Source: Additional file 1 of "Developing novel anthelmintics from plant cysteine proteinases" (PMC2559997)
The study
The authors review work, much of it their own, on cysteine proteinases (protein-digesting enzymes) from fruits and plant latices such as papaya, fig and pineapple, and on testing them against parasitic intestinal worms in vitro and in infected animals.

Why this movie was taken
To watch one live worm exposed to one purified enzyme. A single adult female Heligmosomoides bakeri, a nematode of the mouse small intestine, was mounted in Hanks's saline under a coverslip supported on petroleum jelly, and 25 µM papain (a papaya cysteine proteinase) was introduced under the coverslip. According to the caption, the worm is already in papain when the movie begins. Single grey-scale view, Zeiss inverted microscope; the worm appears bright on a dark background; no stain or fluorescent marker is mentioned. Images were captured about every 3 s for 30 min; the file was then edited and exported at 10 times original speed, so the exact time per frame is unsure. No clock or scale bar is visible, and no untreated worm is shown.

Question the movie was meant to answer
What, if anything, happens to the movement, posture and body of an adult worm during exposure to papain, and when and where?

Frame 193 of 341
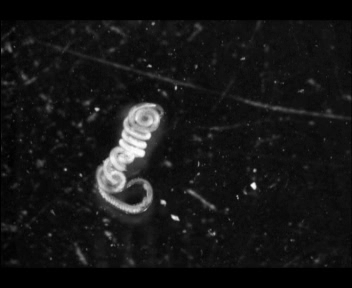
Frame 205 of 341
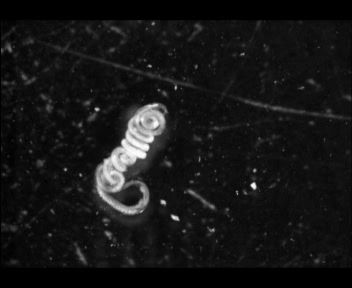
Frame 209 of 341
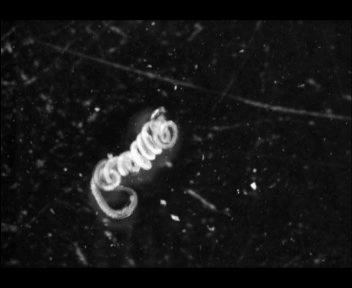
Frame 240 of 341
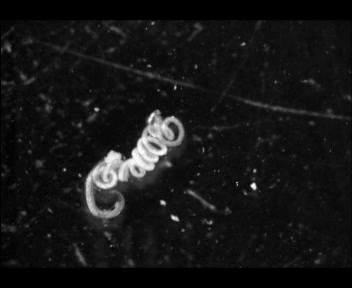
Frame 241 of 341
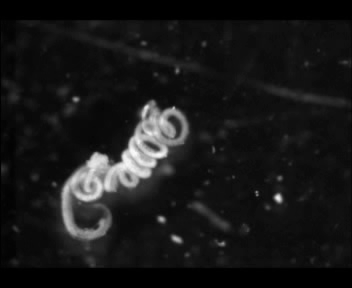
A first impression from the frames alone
Two large, abrupt bends coincide with the first clear herniation, so the worm's own contraction may have triggered the burst. Seen: after near-stillness the helix jumps in two steps (about 206 and 209). A small knob becomes clear beside the lower coils at that moment, then swells into a lumpy mass by about 229, and no bend of that size in the coils follows. Established: lengthwise muscle contraction raises pressure inside a nematode, and other work reports that plant cysteine proteinases weaken nematode cuticle until pressure ruptures it. Inference: a strong contraction may supply the pressure peak that opens an enzyme-weakened spot, so an active worm could hasten its own rupture. The reverse is equally possible: the wall gives way first and the release jolts the coils. The sampled frames do not show which came first.

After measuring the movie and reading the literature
Dying worm turns sharply as its wall bursts
In one parasitic worm exposed to the papaya enzyme papain, the one rupture seen first becomes clear during a quick two-step turn of the coiled body, but the movie cannot show whether the turn caused the burst, followed it, or only brought it into view.

An adult female Heligmosomoides bakeri in papain coils into a helix, slows, and then part of its body wall gives way. The first reader saw that the first clear bulge coincides with two sudden bends and suggested that the worm's own contraction triggered the burst. The tests that would decide this (order of events at high frame rate, several ruptures, relaxed worms at equal dose, pressure) cannot be run on this file.

The coincidence is real, for one rupture in one worm. The file holds 137 distinct images, each repeated two or three times, so the two jumps are two successive steps. Flow inside the worm rises from 0.8-1.8 pixels to 6.9 and 7.3, then falls to about 1. A free spike stands on the lower coils in the first displaced image and a forked knob in the second; outline excess goes from 2.6 to 8.1, 16.6 and 25.1 square pixels. The mass then swells while the coils barely move.

Several measurements go against a causal reading. Of 7 steps this large in the same view, 5 opened nothing, though the wall was less digested then. The helix had been turning the same way since frame 182, from 71 to 52 degrees, and the jumps carry it on to 37. A small ledge sits at the same coil edge before the turn, but it is no proof of an earlier lesion: 76 of 230 ordinary ledges on the outline are as large. By area alone the spike at 207 is no larger than one coil overlap at frame 160; its shape sets it apart.

The order cannot be recovered. Spike and first bend share one step of unknown duration, and most of the roughly 600 images expected from the caption are absent. Swelling without movement suggests (inference) that standing pressure suffices once a hole exists. The turn hinges beside the bulge, so a wall that failed first fits nearly as well.

The authors already report coil, lesion, rupture and loss of viscera and blame internal pressure at the weakest point. Figures 1-5 do not address bend timing. The nearest other paper, from 2021, repeats the mechanism and discusses living versus dead worms for cuticle damage only. In C. elegans, light-driven contraction stiffens the body, yet two drugs expected to contract muscle soften it, so the premise is plausible but not simple.

Verdict: a genuine but single coincidence, cause undetermined. All that is left as new is the timing of the turn.

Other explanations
1. Contraction triggered the burst, about 30%. For: the two steps are the only ones this large between 187 and 240, and the knob enlarges in both; light-driven muscle contraction stiffens C. elegans (PMC10978802). Against: 5 of 7 such steps in the view without a knob; aldicarb and tetramisole, both expected to contract muscle, softened C. elegans, fitted as lower internal stiffness/pressure.
2. Wall gave way first and the coils sprang or lost stiffness at the hinge, about 25%. For: the turn hinges at the lower coils beside the knob; the helix loosens afterwards (width 32 to 37 px). Against: the axis was turning the same way from 182, before any clear knob.
3. The turn exposed or stretched an older lesion, about 20%. For: a 1-2 px ledge at the same coil edge from about 187. Against: the control shows such ledges are ordinary (76 of 230), so this support is weak; true growth follows the turn.
4. Coincidence, about 25%. For: a single event; 7 of 53 steps are as large, so a random onset step would hit one about 13% of the time. Against: those two are the only ones in the quiet stretch.
5. Editing: removed images could make a slow turn look abrupt. Not excluded (137 of about 600 images kept). Debris is fixed and gives no clock; sub-pixel offsets near 207 on the right of the view are unexplained.

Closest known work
PMC2559997 (opened): same movie; coil, lesion and pressure rupture reported. Left over: only the timing of the sharp turn.
PMC8180098 (nearest other paper, opened at relevant passages): papain and latex on C. elegans and H. bakeri; same cuticle weakening and pressure rupture. It discusses living versus dead H. bakeri: 100-fold more papain was used on living worms in earlier work by Stepek et al. than in this study, possibly because live worms secrete inhibitors. That concerns cuticle damage, not rupture timing, and is a confounder for any active-versus-inactive comparison.
PMC10978802 (opened): C. elegans mechanics; light-driven contraction stiffens, aldicarb and tetramisole soften; no proteinase, no rupture.
PMC3068120, PMC4049439 (search only, not opened): sheep and pig treatment.
Ten searches found no comparison of rupture time in active and paralysed proteinase-treated worms. Stepek et al. primary papers were not found and not read.

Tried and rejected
Ledge before the turn as an early lesion: control finds 76 of 230 ordinary ledges as large, so dropped as evidence. Top-hat area at 207 as proof of a spike: a coil overlap at frame 160 gives 8.3 px2; only the shape separates them. Debris as a clock for missing images: fixed, no clock. Whole-worm area: jumps at 185 when the shaft ring closes and is filled. Bright pixels above the coil: dominated by the helix. Small-disk top-hat: loses the knob once wide. Dim spot at (109,154), frames 182-207: stays put while the worm moves, probably debris. Steps at 240-257: zoom or stage changes.

